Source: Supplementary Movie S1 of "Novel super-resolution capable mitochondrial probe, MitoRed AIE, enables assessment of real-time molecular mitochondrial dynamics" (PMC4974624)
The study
The authors test MitoRed AIE, a fluorescent mitochondrial probe, for live-cell single-molecule localization microscopy (dSTORM) and single-particle tracking in COS-7 cells, and compare it with a commercial dye, MitoTracker Deep Red (MTDR).

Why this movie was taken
It is the comparison recording with MTDR, not the new probe. No damaging treatment is described for it. Each dot is a computed position of a blinking MTDR molecule, so the dots mark stained mitochondria; it is not an ordinary fluorescence image. There is one panel, a 3D box seen at an angle. It opens with all detected molecules of the recording together, coloured by time (red = frame 0, blue = frame 20,000), then coloured by depth (scale -1.00 to 1.00 µm, dark purple through red and yellow to white), then plays the depth-coloured time series. Changes of colouring and dot density between these parts are display changes. The recording covers 200 s, which fits about 10 ms per camera frame. No lateral scale bar is visible in the frames supplied.

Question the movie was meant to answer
What can be seen of the shape, position and movement of mitochondria in a living cell with this dye and method over the recording?

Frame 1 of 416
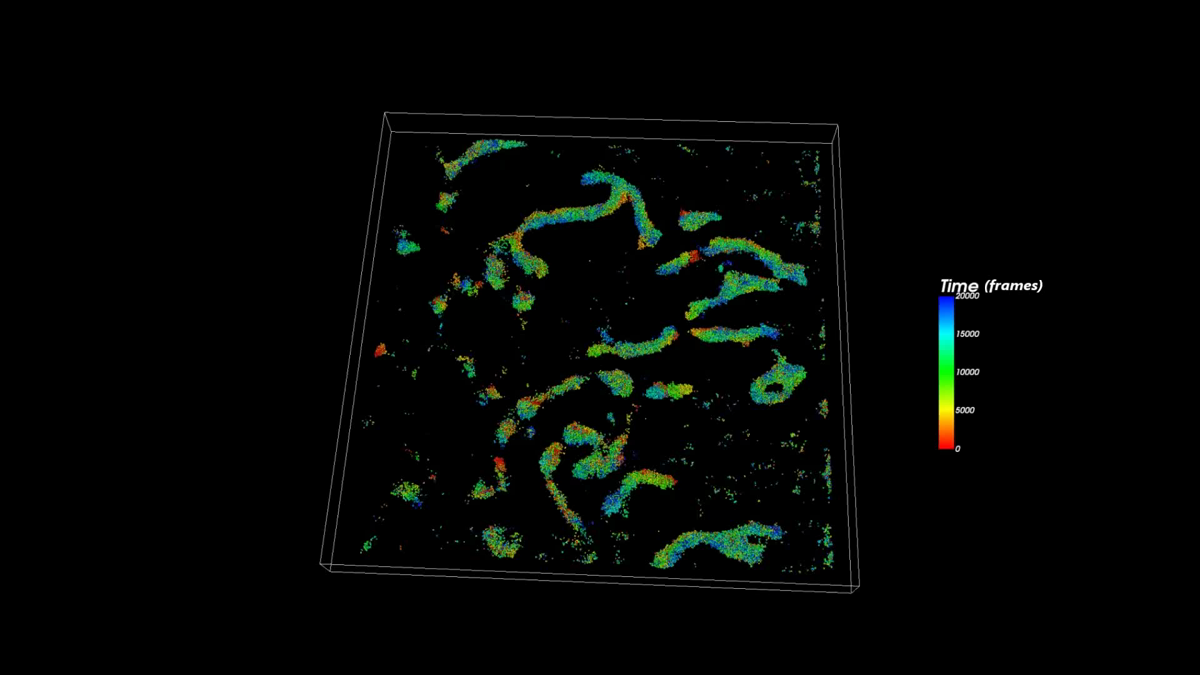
The system is the mitochondria of a living COS-7 cell. These double-membrane organelles make ATP and normally form tubules that motors carry along microtubules, while fission and fusion cut and join them. Dyes of the MitoTracker family accumulate in mitochondria driven by the inner-membrane potential, so the MTDR positions outline stained organelles. The recording asks how much of their shape and movement this dye can reveal over 200 s.

This opening view pools all detections, so each outline is the ground a mitochondrion covered, not its shape at one instant. The population is mostly separate rods and curved tubules, with one long branched tubule and one ring or loop. Early and late detections intermix along most tubule bodies, so these organelles largely held their place. Time separates mainly at tips and flanks, which fits small sliding, bending, extension or retraction. One short central mitochondrion leaves successive time bands along its axis, suggesting that it travelled lengthwise and is really shorter than its trace. Another short rod has early detections at the end facing its neighbour and late ones at the far end, as if it moved away; whether the two were ever joined cannot be told here. Sparse scattered dots are probably background or poorly sampled organelles.

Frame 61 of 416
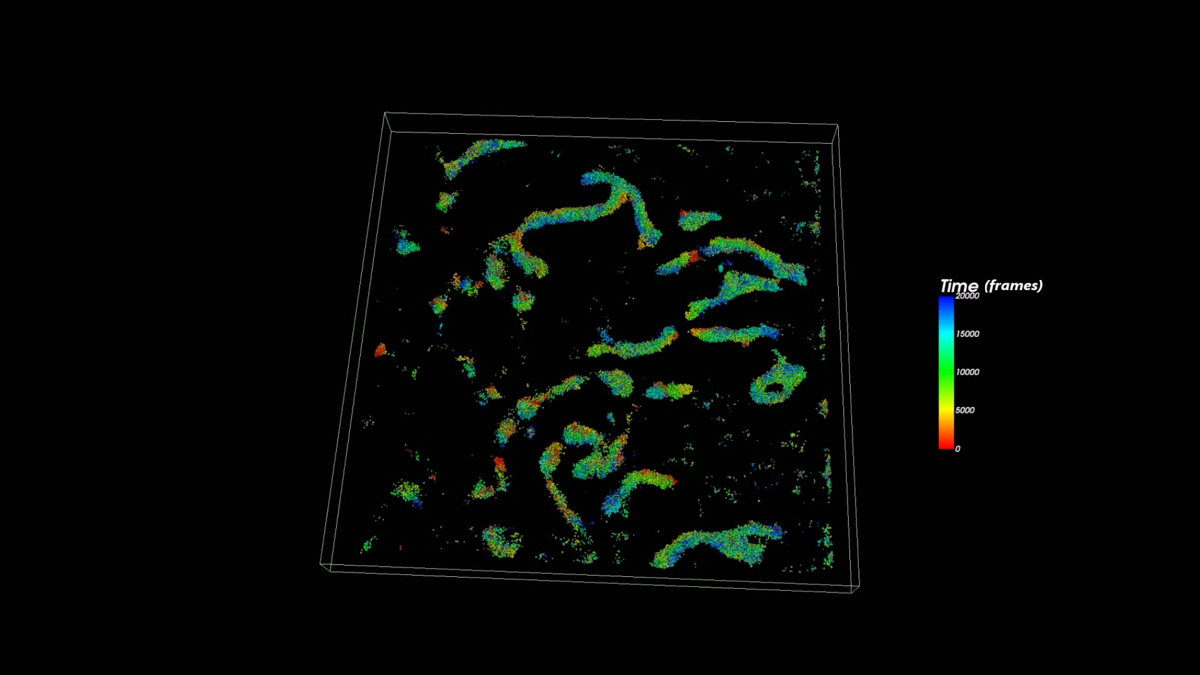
The mitochondria show no new behaviour here: the same pooled 200 s map is held still, and every tubule, the branched one and the ring keep the same outline and time pattern. No cell time passes in this interval, so the lack of motion does not mean the organelles were immobile.

The held map does help explain the displacements. The straight rod right of centre has early detections at its left tip and late ones at its right, while the curved rod below centre runs the opposite way. Stage drift or whole-cell movement would shift all organelles together, so these mitochondria probably moved or reshaped individually, perhaps pulled by motors on differently oriented microtubules, though neither motors nor tracks are labelled. The short central mitochondrion also has some of its earliest detections mid-trace, so its travel may not have been the simple one-way run suggested earlier.

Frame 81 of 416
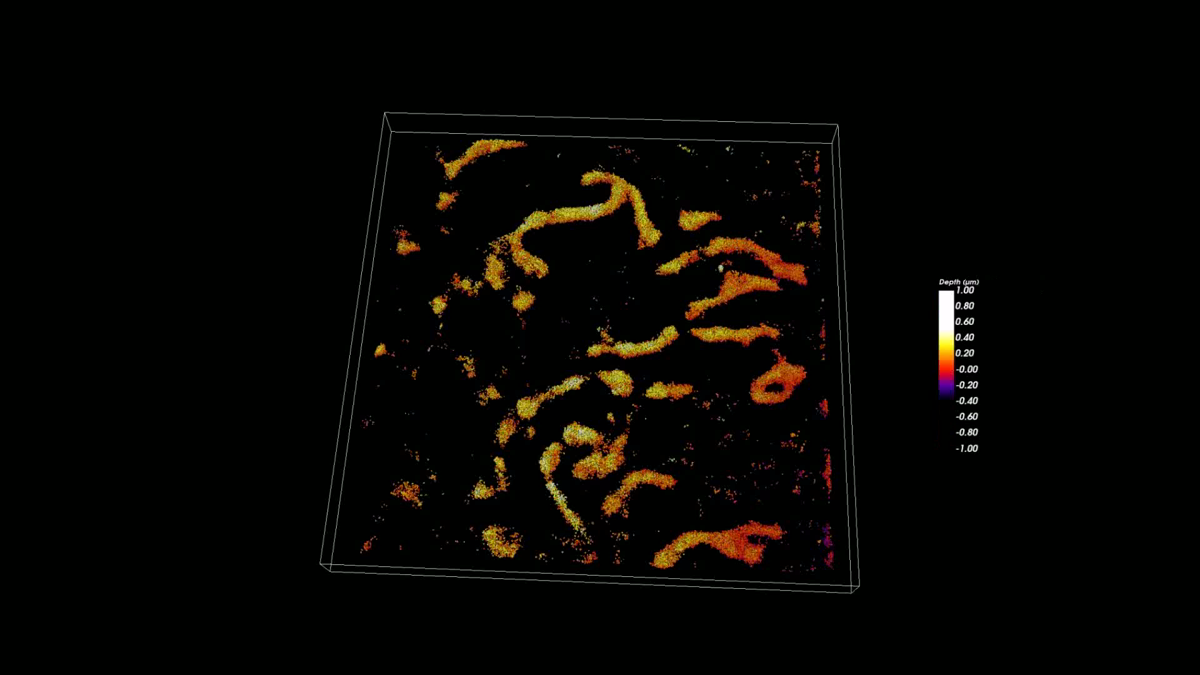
The mitochondria occupy a shallow layer of this cell. With the same pooled detections now coded by depth, most tubules fall between about 0 and 0.4 µm. Their outlines are unchanged, so this is a new measurement of the same 200 s rather than a response by the cell. A thin, spread region of a COS-7 cell would hold mitochondria nearly flat like this.

Single organelles still tilt or bend: the middle of the long branched tubule reaches the high end of the range, and the large mitochondrion at the lower right slopes toward 0 µm along its length. The ring and its right-hand neighbours also lie at lower depth values than the central tubules. The cell may slope there, but a tilted sample or field-dependent depth error could look the same, especially as the sparse edge detections read lowest.

The short rod and its curved neighbour have similar depths where they face each other, so their gap is not simply vertical; whether they were ever joined remains open.

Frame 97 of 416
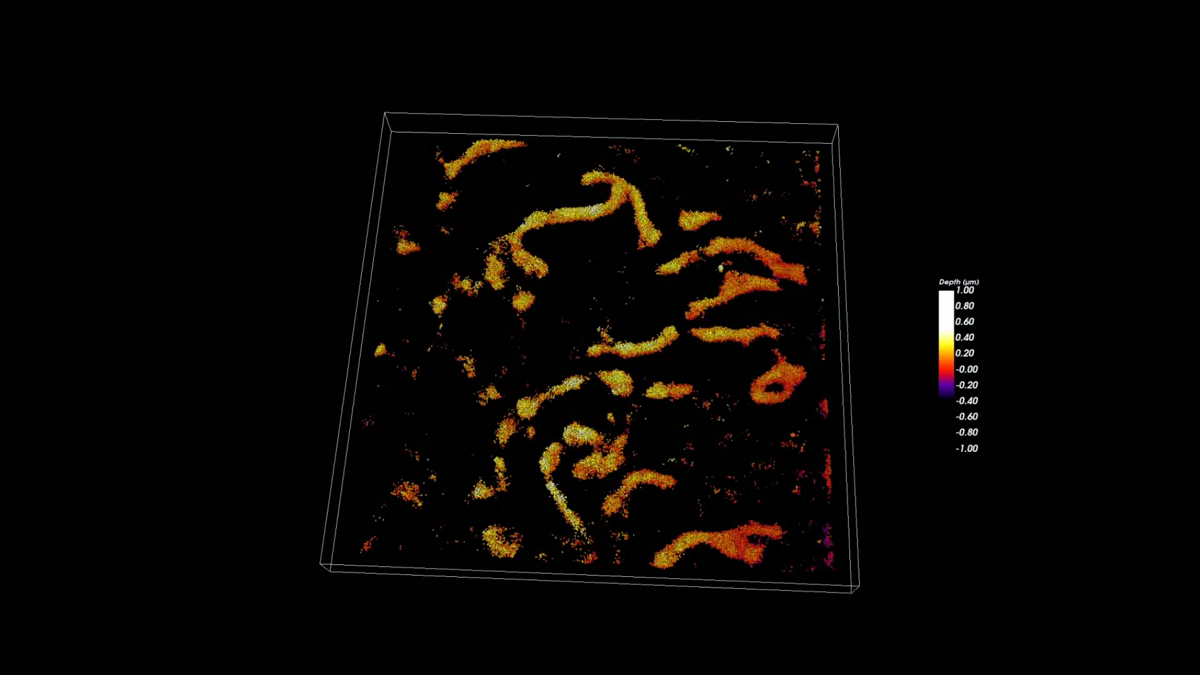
The mitochondria show no new behaviour: the pooled depth map is held still, with every tubule, branch and the ring unchanged, so no cell time passes and nothing can be said here about motion.

The still map does show a limit of pooling. The short mitochondrion between the central tubules and the ring has two halves at different depths, the one facing the ring about 0.1-0.2 µm lower, with a fairly sharp step between them. It may be one tilted organelle, but one that shifted position and depth during the 200 s, or two lying end to end, would leave the same trace. Likewise, the curved tubule to its left narrows between a rounded end and a thicker tip. That could be a real constriction, which in other cells can precede fission, or a stretch the organelle occupied only briefly or that was sparsely sampled. Only the time series can separate these readings.

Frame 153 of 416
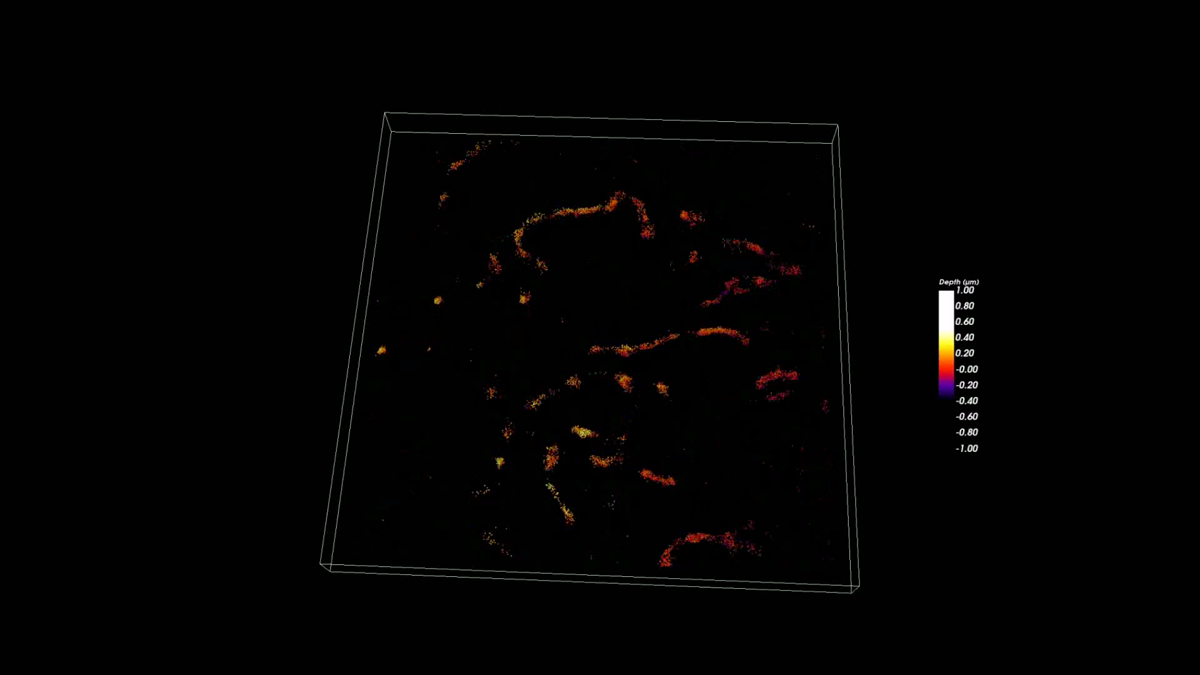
The mitochondria now appear as thin, separate tubules, because the time series has replaced the pooled map. Sparser dots are partly a display effect, but the changed footprints show that broad pooled outlines combined several positions. The short mitochondrion beside the ring occupies only its trace's end away from the ring, favouring displacement over one fixed tilted organelle. The straight rod is a slim arch lacking its trace's far end, and the curved rod below centre shows only its right arm. Both positions match their early time coding, supporting later motion in opposite directions, possibly along microtubules.

The long "branched" tubule shows a bend but no side branch, so that branch may instead record another position or a later outgrowth. The ring appears as two arcs, and the narrowed tubule as separate clusters, but few blinks could break continuous organelles, so neither proves fission. Depths read lower almost everywhere, which suggests focus drift or overlapping-dot display rather than coordinated sinking.

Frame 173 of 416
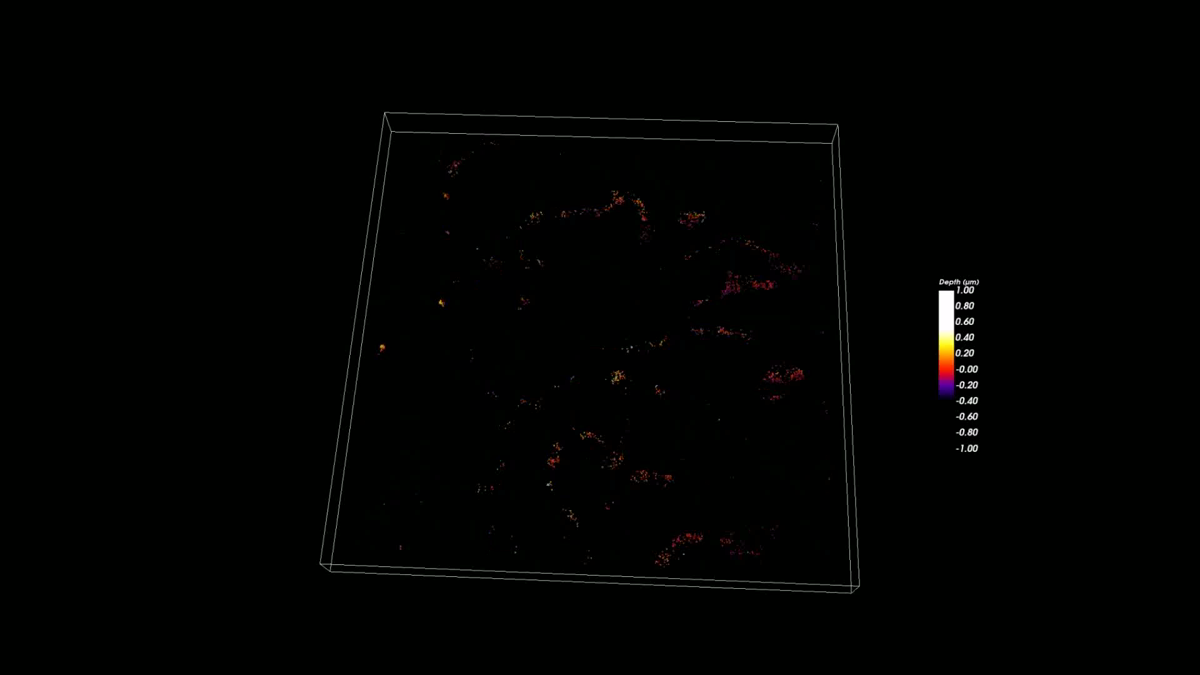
The mitochondria mostly hold their shape and place, with reshaping confined to a few ends. The long bent tubule still shows no side branch, and a narrow gap at its sharp bend shrinks but does not clearly fill, so its two flanks could be one poorly sampled tubule or two abutting ones. The ring fills in to a nearly continuous C-shaped loop before becoming sparse, so its earlier two arcs were probably gaps in sampling, not fission. The straight rod keeps a narrow gap from the tubule beside it, which suggests two organelles, while the short mitochondrion near the ring has not yet moved toward it.

The short rod near the curved mitochondrion gains a thin slanted tail on the side away from this neighbour. Its time coding predicted a move that way, so a motor may be starting to pull its far end, but the shift is still small.

At the end, detections drop abruptly in nearly every organelle while the main outlines stay put. A display window that has just restarted, or fewer blinks, explains this better than loss of mitochondria; it cannot by itself show loss of membrane potential. The scattered dots now bridging some gaps are too few to indicate fusion.

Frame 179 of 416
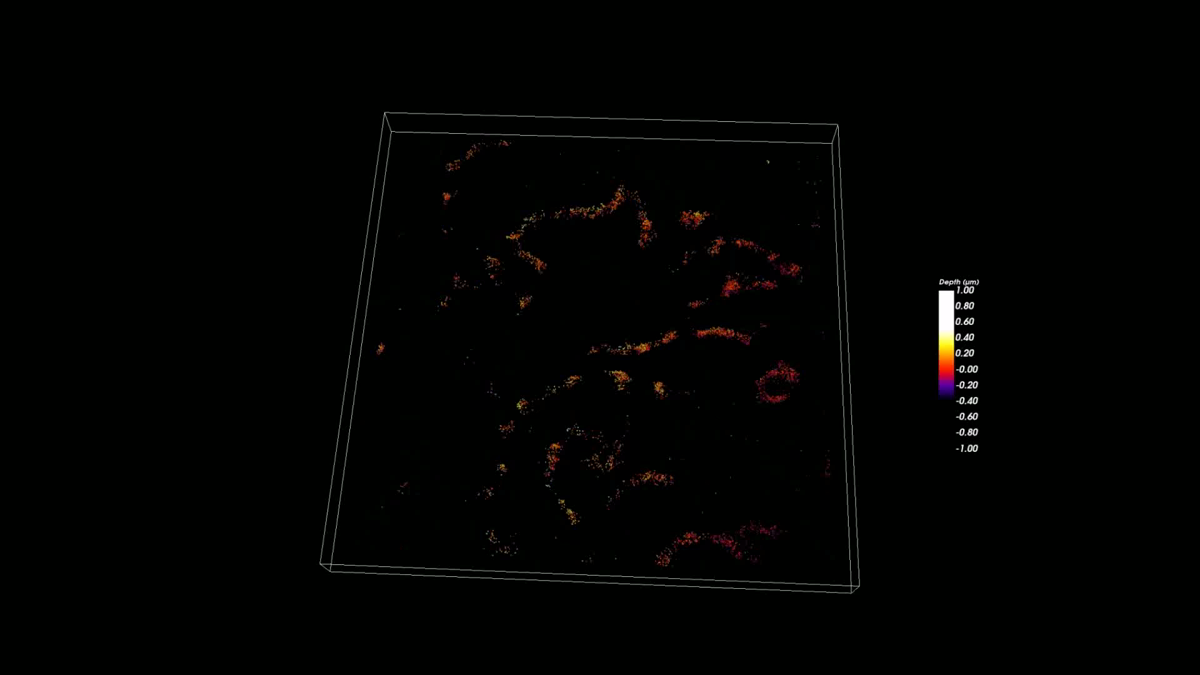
The mitochondria remain stained and largely in place: detections return along the same tubules that had thinned out. This supports the earlier reading that the drop came from the display window or from blinking, not from organelle loss. It says little about membrane potential, because MitoTracker dyes are fixable markers of mitochondrial shape rather than live reporters of potential (PMC5719805).

Denser sampling shows more of their shape. The long tubule is traced around its second bend into a short hooked end, and the ring again shows most of its rim around an empty centre, consistent with a looped or curled mitochondrion. The straight rod and its neighbour fill in, yet the gap between them stays clear, strengthening the case for two organelles. The short mitochondrion near the ring keeps its position; a few dots on its ring-facing side are too sparse to show movement.

The curved mitochondrion's tip bends down toward the short rod, while that rod thins to a faint slanted strip further from its first place, so both are probably moving. Depth readings in most organelles match those before the dip, so there is no sign of vertical movement. No fission or fusion is resolved.

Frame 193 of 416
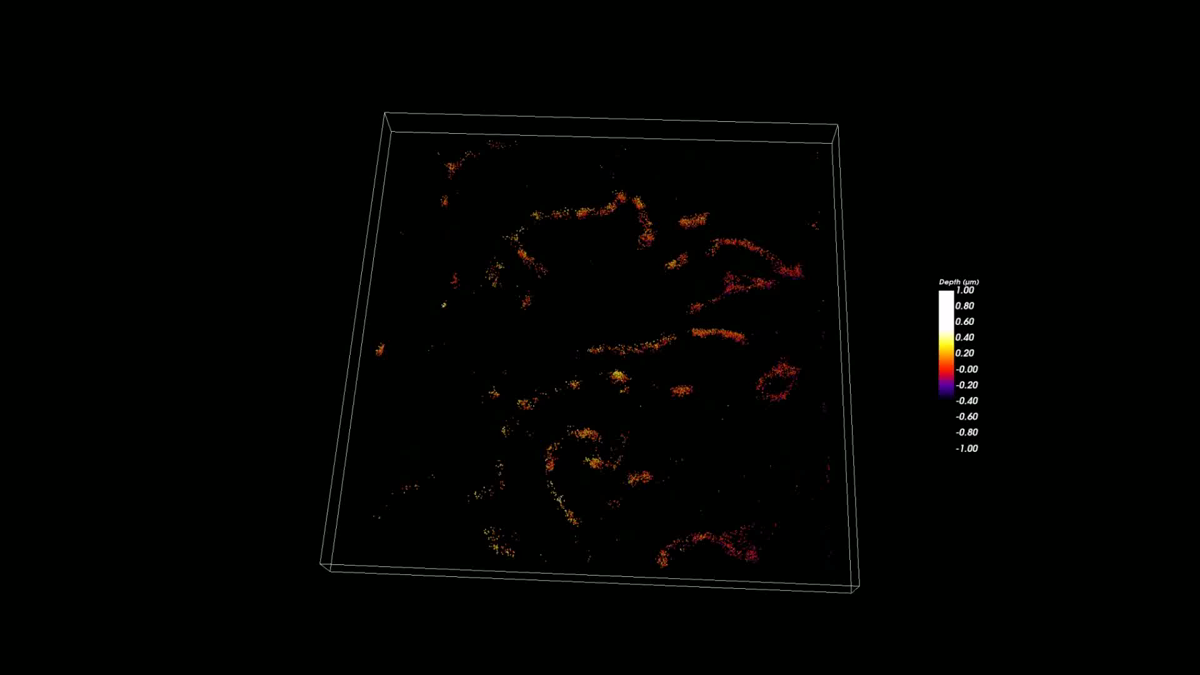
The short mitochondrion near the ring has now moved as a unit toward the ring, by about its own length. It was an upright cluster, then spread along the direction of travel, and then compacted further on, leaving its old place empty. The shift took only two updates, roughly 10 s if the updates share the recording evenly. Its neighbours kept their places, so drift cannot explain this; a burst of motor pulling along a microtubule is likely, though neither is labelled. Its depth reading also falls, so the two-level pooled trace was probably one organelle recorded at successive positions, not two end to end. Field-dependent depth error could contribute to that fall.

The short rod near the curved mitochondrion also completes a move: it refills as a slanted body farther from that neighbour, as its time coding predicted. The curved rod below centre withdraws its ring-side end while its other end advances, so lengthwise sliding fits as well as retraction. The straight rod shifts slightly toward its neighbour and begins to lose its arch; their gap stays open. Denser sampling makes several other tubules look more continuous without showing fusion.

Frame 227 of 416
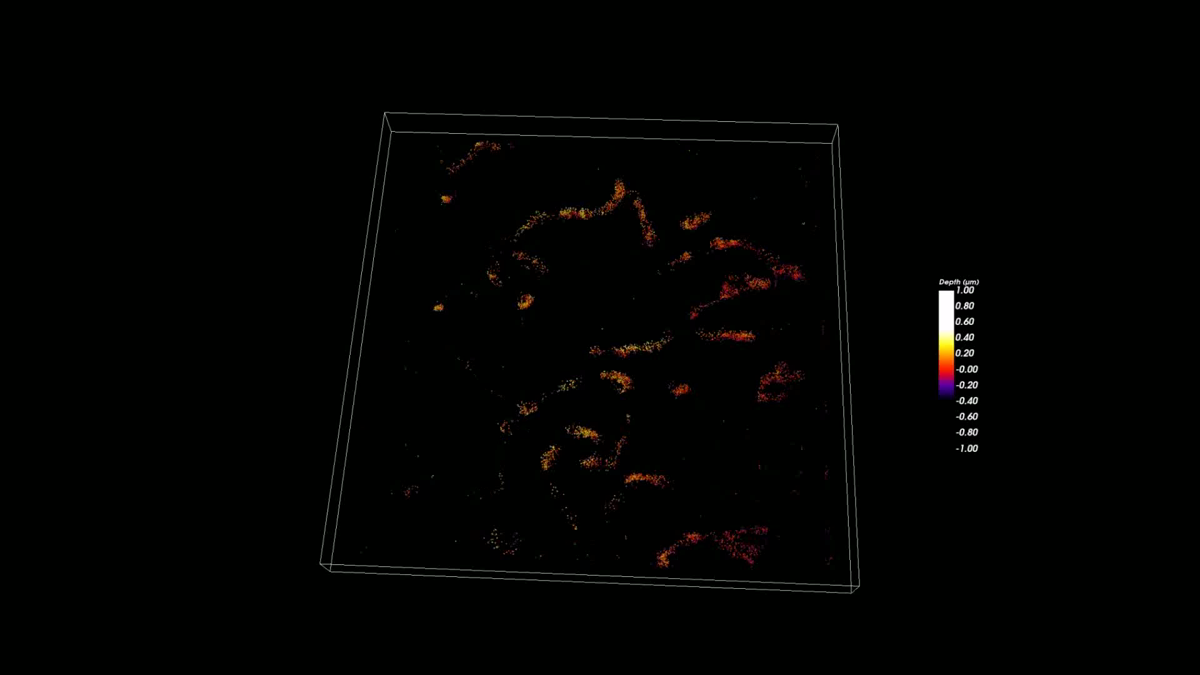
The straight rod is now making its expected move, sliding toward the side away from its tubule neighbour. Its far end advances first, while its near end thins and then mostly clears by the end; it also loses its arch and straightens. The widening gap supports two separate organelles. Leading-end pulling by a motor along a microtubule would explain this, though neither is labelled.

The long tubule's sharp bend is drawn outward into a taller peak early in the interval and then holds, while its flanks stay anchored. A local pull could do this; in other cells motors can draw new branches from such sites, but no separate branch is resolved.

The curved rod below centre re-extends toward the ring side, so its earlier shortening was reversible or partly sparse sampling, not the start of one-way retraction. The short mitochondrion near the ring stays parked after its quick run, fitting stop-and-go transport. The small central mitochondrion ends as a hooked shape, but this is too brief to call growth or fusion.

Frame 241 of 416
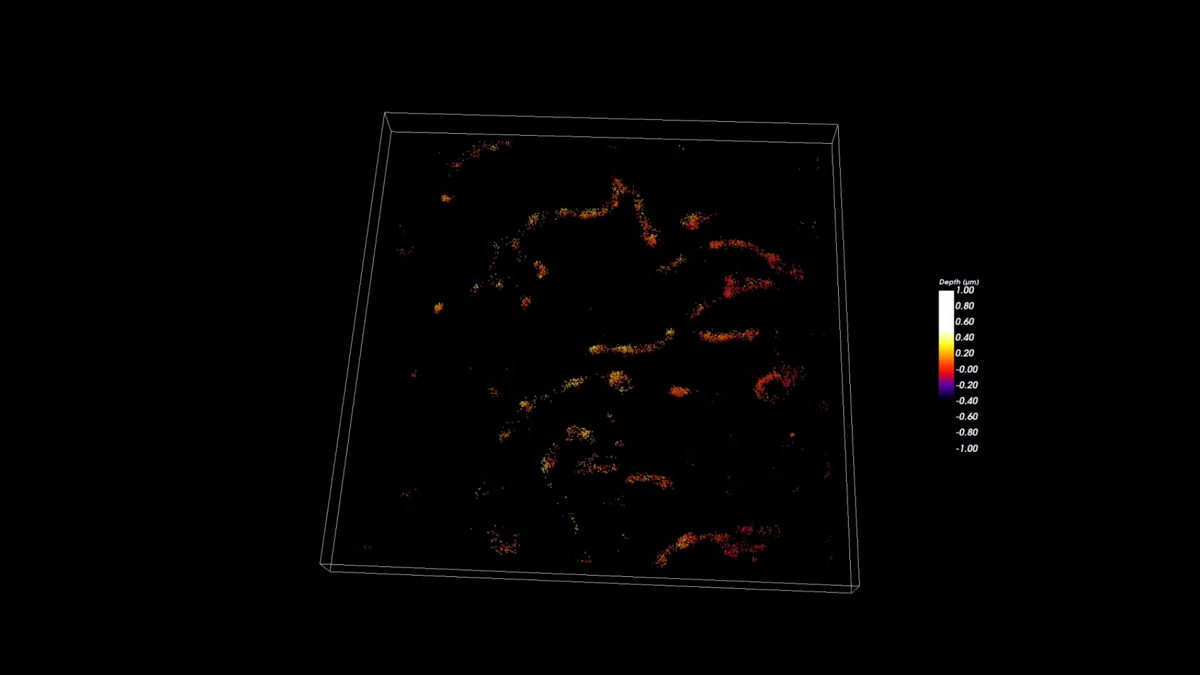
The small central mitochondrion seems to be curling up. Its hooked arm pulls in and the organelle becomes a compact cluster, then a small rounded form with a less-filled middle that holds to the end. Bending back on itself would do this, and so could rounding of a short tubule, but it is too small to show whether its ends joined. The large ring shows its curved rim and empty centre more clearly, supporting a looped mitochondrion, though its far side remains sparse.

The straight rod has almost stopped after its slide. Its near end fills in again, so some of the clearing I noted was thin sampling and the rod moved less than it seemed. The short mitochondrion near the ring is also still parked, as in the pauses of stop-and-go transport.

The long tubule's raised bend persists and narrows to a peak, perhaps a short stub with both flanks meeting below it. That would fit a pulled-out branch, but the dots cannot yet distinguish it from a tight fold.

